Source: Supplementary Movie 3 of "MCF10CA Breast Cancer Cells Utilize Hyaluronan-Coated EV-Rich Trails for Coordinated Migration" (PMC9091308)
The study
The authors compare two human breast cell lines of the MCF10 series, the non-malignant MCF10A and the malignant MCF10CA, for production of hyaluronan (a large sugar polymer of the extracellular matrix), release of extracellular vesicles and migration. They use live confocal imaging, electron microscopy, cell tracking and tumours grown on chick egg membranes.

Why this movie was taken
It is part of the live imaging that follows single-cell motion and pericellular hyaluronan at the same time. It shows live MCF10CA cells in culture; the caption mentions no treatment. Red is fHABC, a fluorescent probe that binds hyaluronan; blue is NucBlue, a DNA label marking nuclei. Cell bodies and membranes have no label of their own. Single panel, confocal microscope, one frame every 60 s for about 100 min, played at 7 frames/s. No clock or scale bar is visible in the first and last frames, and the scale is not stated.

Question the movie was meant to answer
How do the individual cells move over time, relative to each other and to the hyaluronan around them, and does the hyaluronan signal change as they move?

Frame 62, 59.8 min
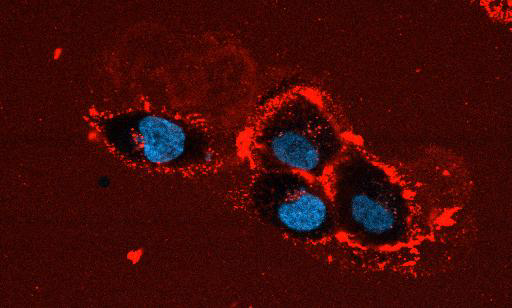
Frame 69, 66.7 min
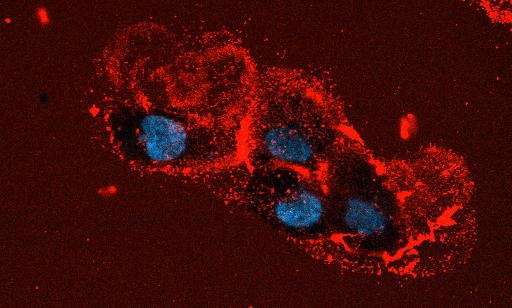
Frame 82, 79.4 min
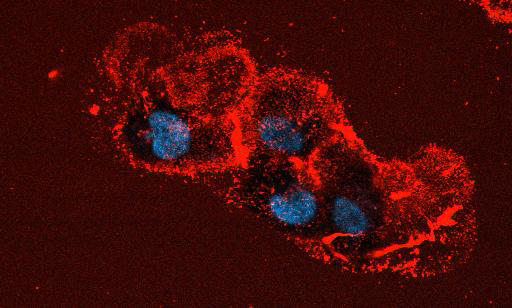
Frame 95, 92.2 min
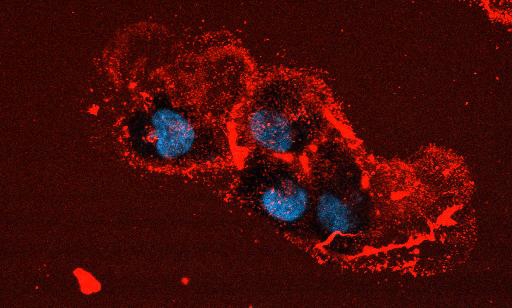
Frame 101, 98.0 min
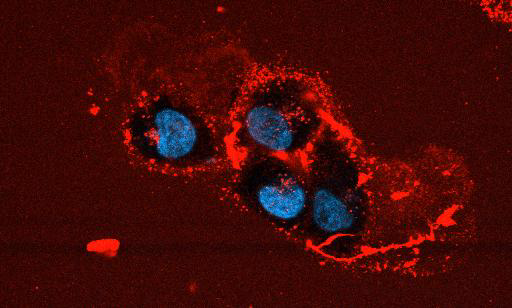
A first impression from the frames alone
A cell-edge hyaluronan wall becomes a long forked cable anchored behind the withdrawing cell. Seen: the lower wall is continuous with an outer clump at about 60-66 min; later its outer end stays fixed, it extends as a narrow strand, and it joins the bent seam beneath the nucleus by about 95 min. The fork survives a rise and partial fall of the plane. Inference: it may be a load-bearing hyaluronan tether or a coated retraction fibre; a wall passively laid on the substrate would look similar.

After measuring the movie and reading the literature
Moving cancer cell leaves a hyaluronan strand behind
In one filmed breast cancer cell, the sugar-rich seam along its edge stayed behind as a narrow branched strand as the cell backed away; the old end was fixed and the part near the cell moved before settling, but whether the strand carries load was not tested.

The tests that would decide what this strand does (cutting and recoil, z-stacks, a membrane label) cannot be run on this movie. What follows is one strand, from one of four cells, in one of two hyaluronan-labelled movies.

This MCF10CA cell leaves a narrow, branched hyaluronan strand as it withdraws. The first reader saw a real structure but dated its start too late and read too much into its joining.

The field does not drift. Between frames 58 and 103 the cell's right edge retreats by about 48 px, while the strand at x=420 stays within 2 px, as does the outer clump. Fixed features along the outer strand date from about frame 41-48, and a branched deposit is visible in frame 1. The visible strand therefore lengthens at its inner end, and the outer part does not stretch.

The join at about 95 min is weak evidence that two pieces met. The wall is unbroken in frames 64-67; at the refocus between frames 68 and 69 the gap goes from 8 to 40 px. It narrows to 8-9 px while the low plane is held and closes fully just after another plane shift. One seam partly out of plane is the simplest reading, but it is inferred.

The inner part moves. At x=390 it bows outward by about 11 px in frames 61-70, 7 px of this before the refocus, returns by frame 78 and is then nearly still. Registration gives 9.9 px between frames 70 and 78, against 0.3 px for nearby puncta. Against this, a second control band of puncta moved 2 px in those frames and about 6 px earlier, one longer-interval registration disagreed, and a tilted wall viewed at a new height could enlarge the swing. A swelling also slides about 11 px toward the cell, although its tracker jumped once. The movement argues against the inner part being laid down in place. It does not separate tension from carriage by the cell edge, which bulges along with the bow; the straightness ratio shows no consistent change.

Video_4 has diffuse trails and no strand. Figure 5B prints this movie and marks this cell's trail; the strand is visible but undescribed in the passages read. Figure 6 shows branched CD9-positive strands that barely stand out in the hyaluronan channel, so a coated retraction fibre is possible. The probe could favour bundling: a versican domain induces cables in fibroblasts, under different conditions.

I judge this a new case of a known kind: the paper's trail deposition, here with a cell-edge seam left behind as a strand. Only the strand's timing and motion are added.

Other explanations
1. Load-bearing hyaluronan tether, 0.1. For: the inner part returns toward a straighter line in frames 70-78, and a swelling slides cellward. Against: the outward bow runs along the bulging cell edge, so the edge may carry it both ways; the outer part does not lengthen; path-to-chord ratio stays 1.014-1.029 with no consistent fall. Tension untested.
2. Hyaluronan-coated retraction fibre or membrane strand, 0.2. For: the paper reports long retraction fibres at the rear; Fig 6A,C shows long branched CD9-positive strands on a trail. Against: in Fig 6B those strands barely stand out in the hyaluronan channel, unlike this saturated strand. No membrane label in the movie, so untested.
3. Focus artefact makes the whole event, 0.05. Against: the outer strand is seen at both planes, and 7 px of the bow occurs before the refocus. It does explain much of the apparent join, and could enlarge the swing if the wall is tilted.
4. Probe-induced bundling, about 0.2 as a contributor (not exclusive of the others). The probe is a hyaluronan-binding complex used at 10 ug/ml for 2 h. Versican G1 at 10 ug/ml for 24 h induced hyaluronan cables in fibroblasts (PMC4888412). Different protein, exposure and cells; Video_4, with the same probe, shows no strand. A lead only.

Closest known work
Nearest: PMC9091308 (source, opened). Same movie; hyaluronan trail left behind a withdrawing cell, adherent to the plate. Left as new: only the timing and motion of this one strand (fixed outer part, inner part that moves before settling).
PMC4888412 (opened, passages): hyaluronan cable-like structures extending up to 50 um from and between fibroblasts, observed to tether cells, induced by added versican G1. Differs: induced, stained cultures, other cell type, no filmed withdrawal in the passages read.
PMC8448080 (opened, passages; review): hyaluronan-coated protrusions, vesicles from retraction fibres, trails or footprints. Differs: fibres and vesicles, not an edge wall becoming a strand.
PMC7409202 (opened; search for retraction, fHABC, trail, cable gave no match): hyaluronan synthesis and filopodia.
PMC6028120 (abstract only): cable-like hyaluronan in airway smooth muscle cultures.

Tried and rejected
Path tracing to the fork gave unreliable lengths when the gap was open, because it detoured through substrate puncta; lengths and ratios from a check are not used. Automatic dark-body edge jumped to ~420 in many frames. Frame 72-91 registration of the inner strand was (2.2, 13.8) px and not trusted. The swelling tracker jumped at frame 82. Brightness along the strand rejected for saturation. No micrometre scale assigned: the bar in Fig 5B is on the other movie's panel. No repeated frames among the sampled odd frames. Eight of 10 literature searches used; none of the titles and abstracts returned describes a filmed edge wall becoming a strand.

